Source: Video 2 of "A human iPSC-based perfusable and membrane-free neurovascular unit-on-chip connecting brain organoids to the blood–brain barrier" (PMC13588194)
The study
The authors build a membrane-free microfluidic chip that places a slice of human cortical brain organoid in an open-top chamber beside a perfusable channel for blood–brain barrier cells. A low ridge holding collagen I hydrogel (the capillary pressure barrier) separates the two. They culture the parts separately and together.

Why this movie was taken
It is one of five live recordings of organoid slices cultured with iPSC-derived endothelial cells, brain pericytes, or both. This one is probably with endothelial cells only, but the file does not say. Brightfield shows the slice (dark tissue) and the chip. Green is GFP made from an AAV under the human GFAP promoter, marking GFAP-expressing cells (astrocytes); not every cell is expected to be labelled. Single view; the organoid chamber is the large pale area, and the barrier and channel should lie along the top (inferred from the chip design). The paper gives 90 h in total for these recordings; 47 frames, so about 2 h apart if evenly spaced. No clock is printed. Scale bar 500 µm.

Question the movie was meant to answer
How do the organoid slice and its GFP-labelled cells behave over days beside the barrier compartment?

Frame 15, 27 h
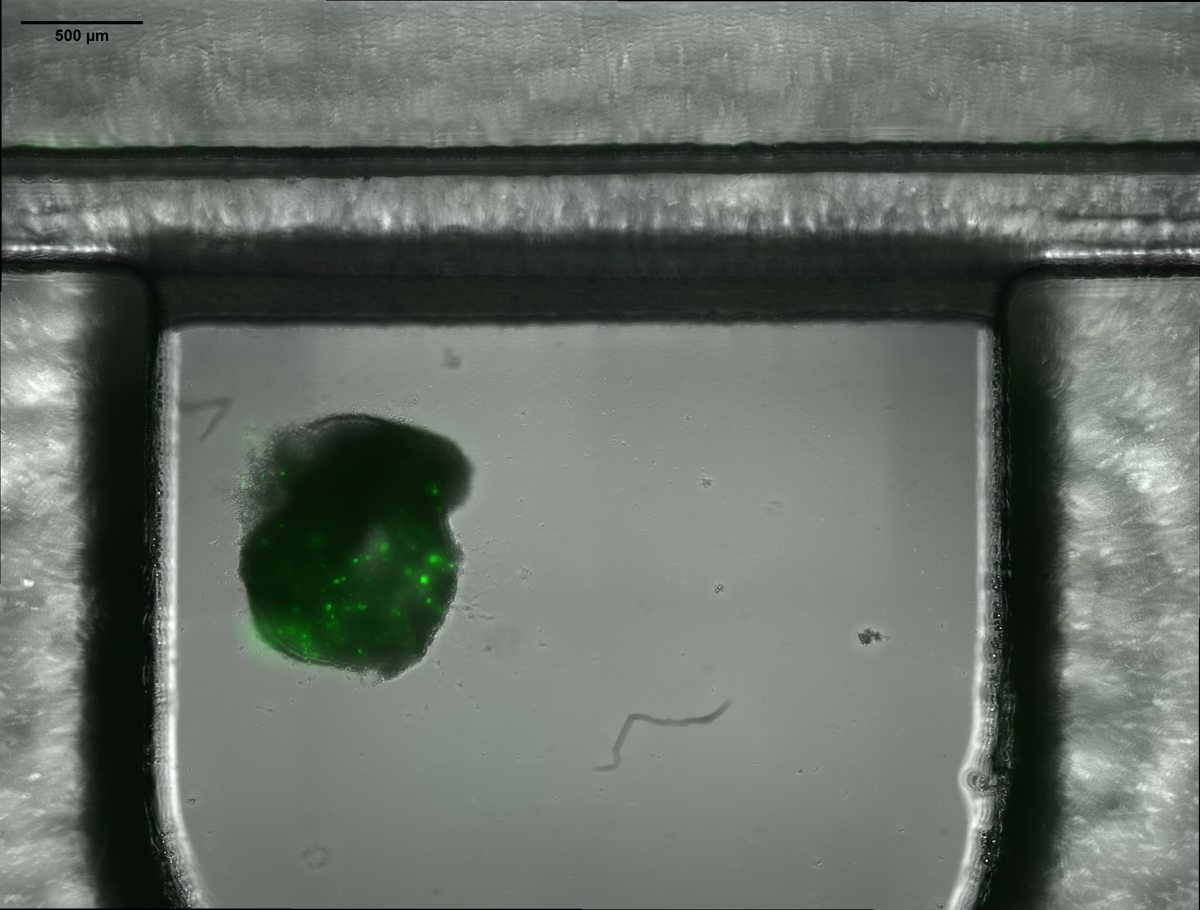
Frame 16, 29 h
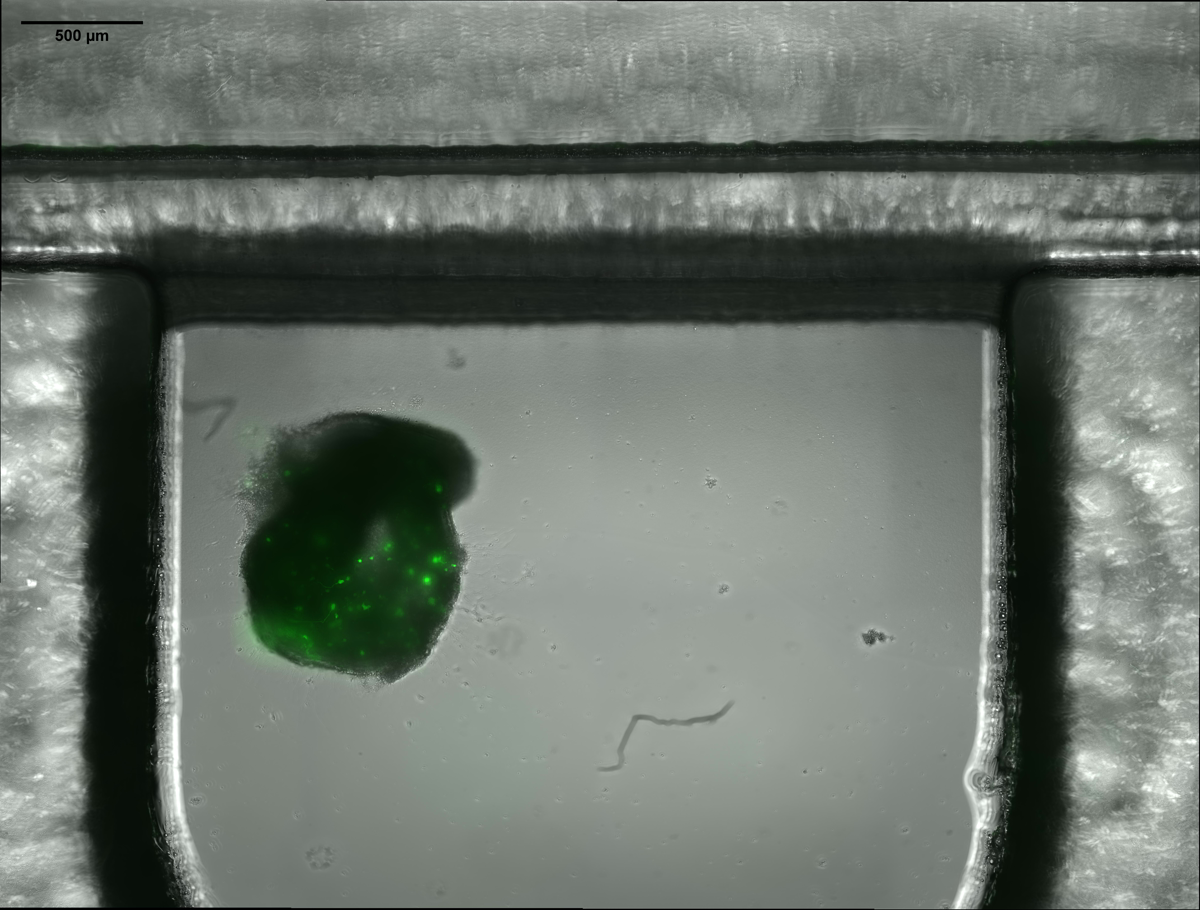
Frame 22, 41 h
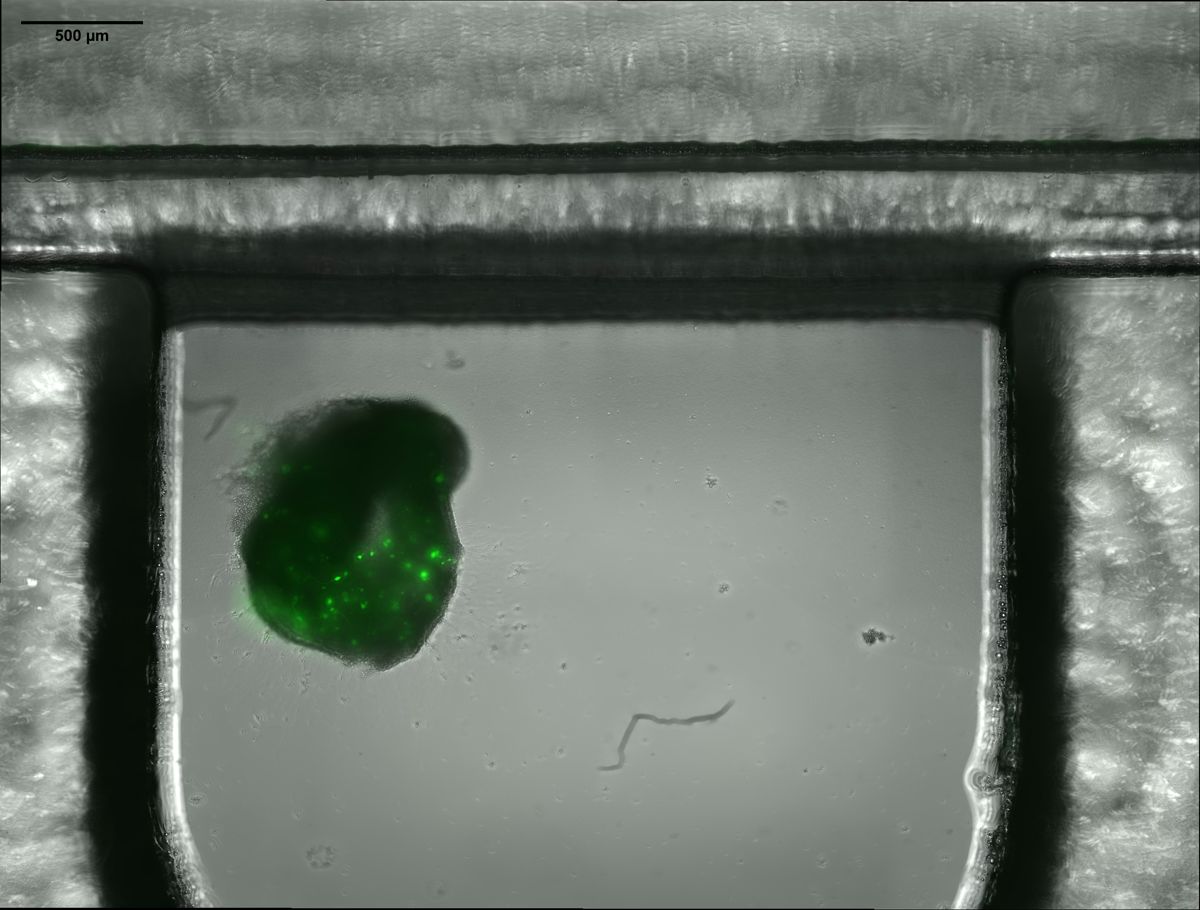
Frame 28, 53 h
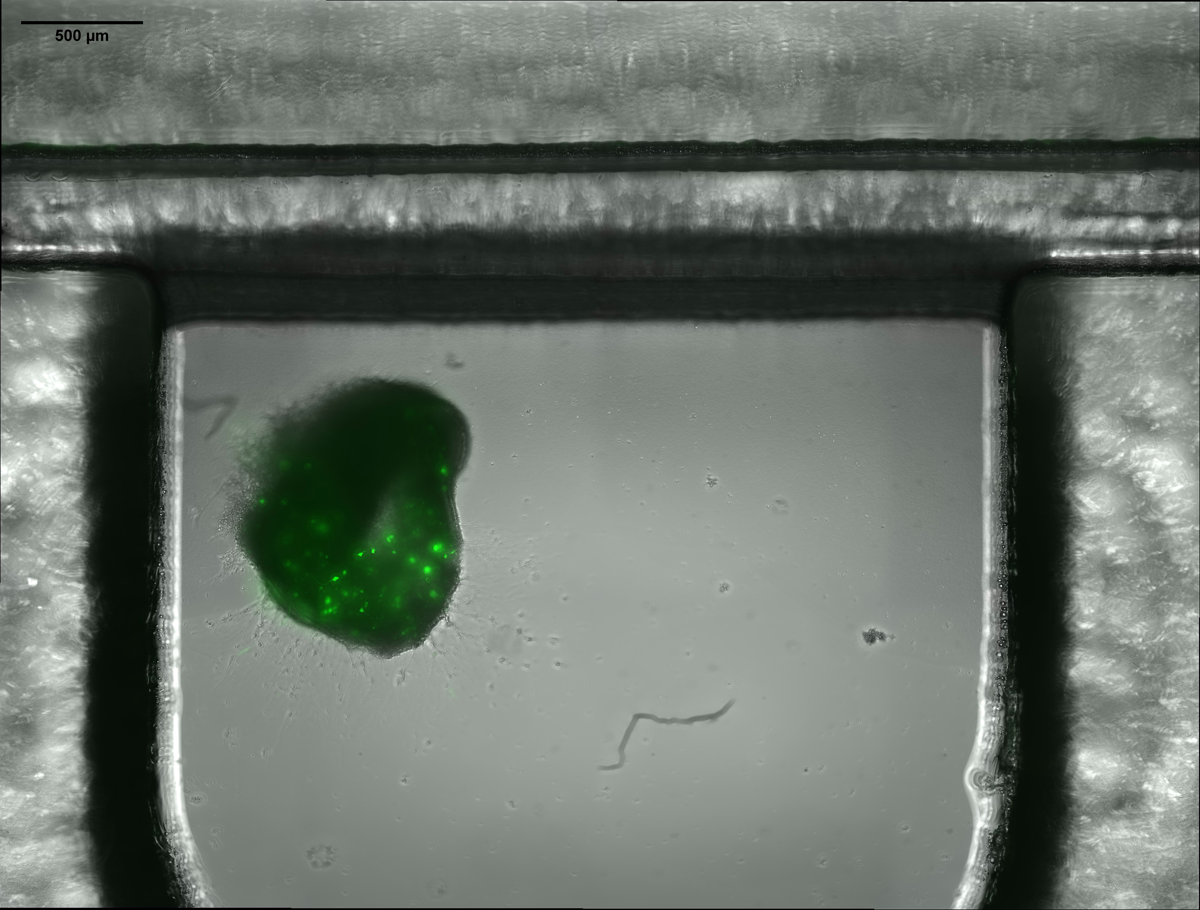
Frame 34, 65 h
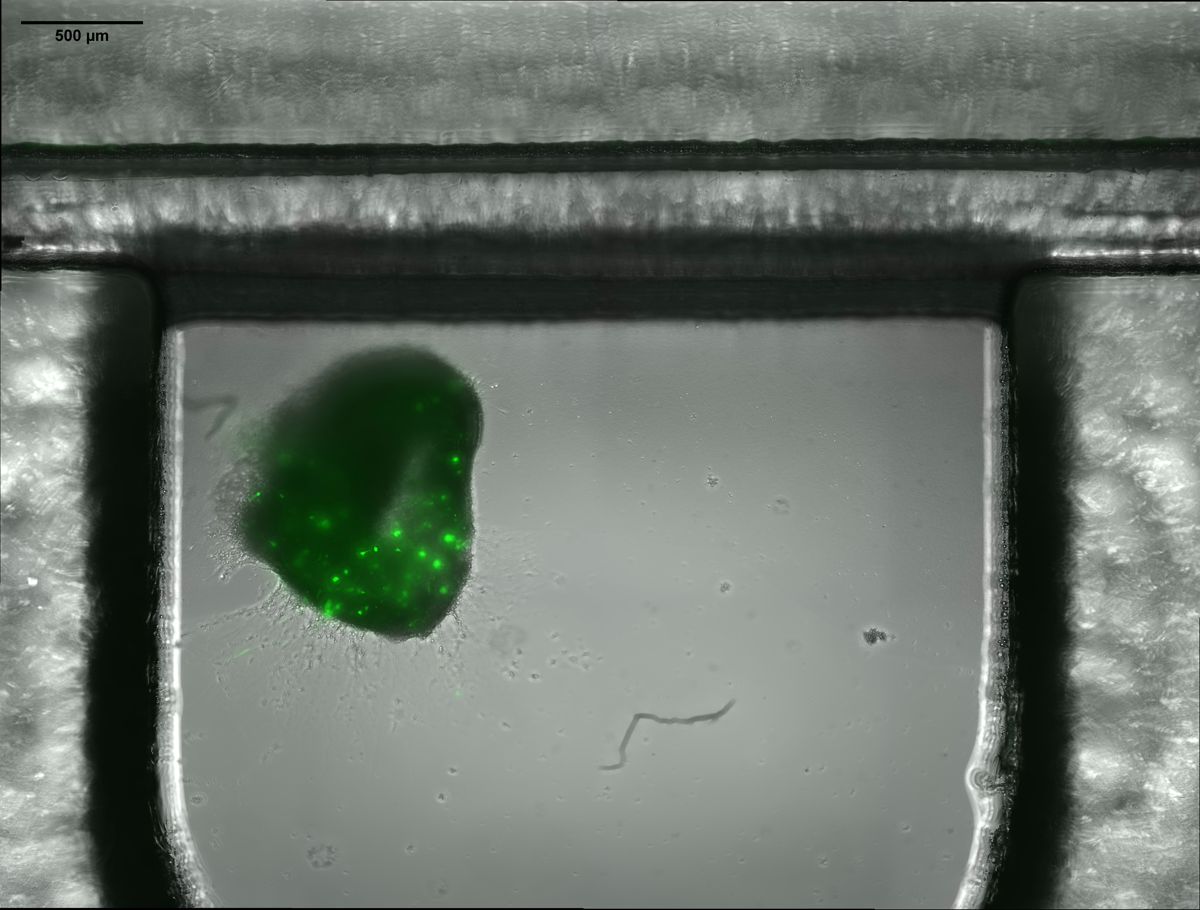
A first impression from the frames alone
The lobe speeds up steadily as it nears the barrier side. Frames: the lobe front is nearly still before 25 h. From the notes it then advances about 60 µm (29-41 h), 80 µm (41-53 h) and 130 µm (53-65 h), and most of the last 90 µm is covered by about 72 h. Mean speed therefore rises from about 5 to over 10 µm/h with no plateau until the edge is met. Passive settling or a relaxing elastic recoil would be expected to slow down. Inference: a rising driving force is needed. It could come from growing adhesion under the lobe, weakening anchorage of the far end, softening tissue, or a cue that strengthens with proximity. Only the last involves the barrier compartment. One slice cannot separate time from distance.

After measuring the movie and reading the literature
Slice's leading rim speeds up, its body does not
In one recording, the rim of a lab-grown brain slice doubled its speed on the way to the blood-vessel side of its chip, but none of 38 tracked cells in the slice sped up as much, and almost none of those cells lay close behind the rim, so why the rim sped up is untested.

What could not be tested comes first. This is one slice, in one focal plane, with no barrier-free control. Of 38 cells that could be followed, only one lies within 350 µm of the moving front. The cause of the speed-up is therefore untested.

What is seen: the outline of the barrier-facing lobe does speed up. Against fixed debris and the chamber edge it moves at 4.8, 6.5 and 10.8 µm/h in three successive intervals of about 12 h, as the first reader noted. Drift is too small to explain it. Whether the rise goes on until contact depends on where the edge is drawn. From frame 28 to 36 the 45% contour is flat at 10.0 µm/h, while the 60% contour still rises at about half its earlier rate. 'Steadily, with no plateau' is thus only partly right.

The body of the slice does not follow. None of 38 tracked cells gained 5 µm/h, where the front gained about 6. The same tracker recovered a front-like speed-up in 40 of 40 spots when it was imposed on the images. There is counter-evidence: 16 of 38 were somewhat faster late, eight of them by over 1 µm/h, and cells on the right side gained slightly. One faint blob near the front seemed to move fast but its track is not reliable. The nearest reliable cell slowed.

At the same time the leading edge widened while the flank stayed sharp, and the outline area began to grow. My inference is that the margin or front of the lobe spreads, thins or lifts. Blur alone cannot prove this, because the mid-brightness contour really advances, and because contours also disagreed in another recording for what is probably a different reason.

A pull that strengthens with nearness gets no support elsewhere. None of three testable recordings accelerates to the edge: one stays put at about 180 µm, one approaches and then retreats, one starts closer and slows. A fourth starts at the edge. All recordings jump at frames 14-15, probably handling, so time, handling and distance stay entangled. The claim that passive motion must slow is also unsafe, since a tipping lobe can accelerate (inference).

The paper already reports that the slice in this video moved toward the barrier cells, without kinetics in what I read; Fig. S3 shows stills of other slices. Margins outrunning the body are known from spreading aggregates. What is left as new is a small kinetic detail in one slice.

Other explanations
A. Cue growing with proximity. Test needed: distance-varied and cell-free chips; not available. For: direction; the 60% contour still rises slightly (+0.092±0.038). Against: 45% contour flat from 244 to 89 µm; 0 of 3 testable other recordings accelerate; S4, nearer, slows (contact with the edge or gel may cause that); S1 at 175 µm stays put. The paper also saw cells migrate toward an empty, flow-free channel in a whole early organoid in Matrigel, so direction alone does not show a cue from barrier cells. 7%.

B. Adhesion build-up or release of the rear with time. For: change near 45-55 h, visible floor outgrowth grows. Against: no matching step in 3 other recordings. Untested; could be the upstream cause of margin spreading. 35%, not exclusive.

C. Handling or medium change. Methods: refresh two days after start of co-culture. All five recordings jump at frames 14-15, probably handling (inferred). Front 1.2 µm/h (f8-14) against 4.2 (f16-19). Whether 0 h is the start of co-culture is not stated in what I read. 20% as contributor.

D. Drift or global refocus after frame 16. Lateral drift excluded; flank stays sharp. 5%.

E. Passive tipping of a thick lobe. Not excluded; tipping can accelerate, so the reader's rule that passive motion must slow does not hold (inference). 10%.

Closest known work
Nearest for the event: PMC13588194 (opened). Same slice approach; lacks kinetics and separation of margin from body.
Nearest for the behaviour: PMC5691206 (opened): an aggregate on an adhesive surface spreads by a film ahead of the body, area linear in time, so a radial front slows. Same: outer margin outruns the body. Different: sarcoma cells, symmetric film, slowing.
PMC11285874 (opened in passages): margin and bulk move differently with out-of-plane flow near the edge. Different: micropatterned gels, no directed approach.
PMC12442610 (search abstract only): active wetting of tumour spheroids.
Left as new: the timing and speed of the margin of one organoid slice, and its mismatch with the tracked body. Searches 25-28, 31, 32, 36 (titles and abstracts only) found no paper on acceleration of a brain slice or organoid toward a vascular compartment.

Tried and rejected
Checks sought the chamber edge at the wrong height and clipped the front; only registration and scale kept; outlines redone and checked by eye. A 20-80% edge width in a check included the wall shadow; replaced in a check. 60% contour saturates at a 33 µm floor in S4 and S5; darker contours used. S5 jumps around frames 6-8 and near frame 40 not read as movement. Faint blobs at the front (amplitude below ~5) hopped between spots, excluded; the one spot at (361,421) that seemed to move 13.5 µm/h in frames 28-36 is among these (amplitude 1.6), and if real would go against my reading. My earlier statement that the plateau is clear is narrowed: true for one contour, partial for the other. My earlier use of the dark core as proof is narrowed: S3 shows contour disagreement too.

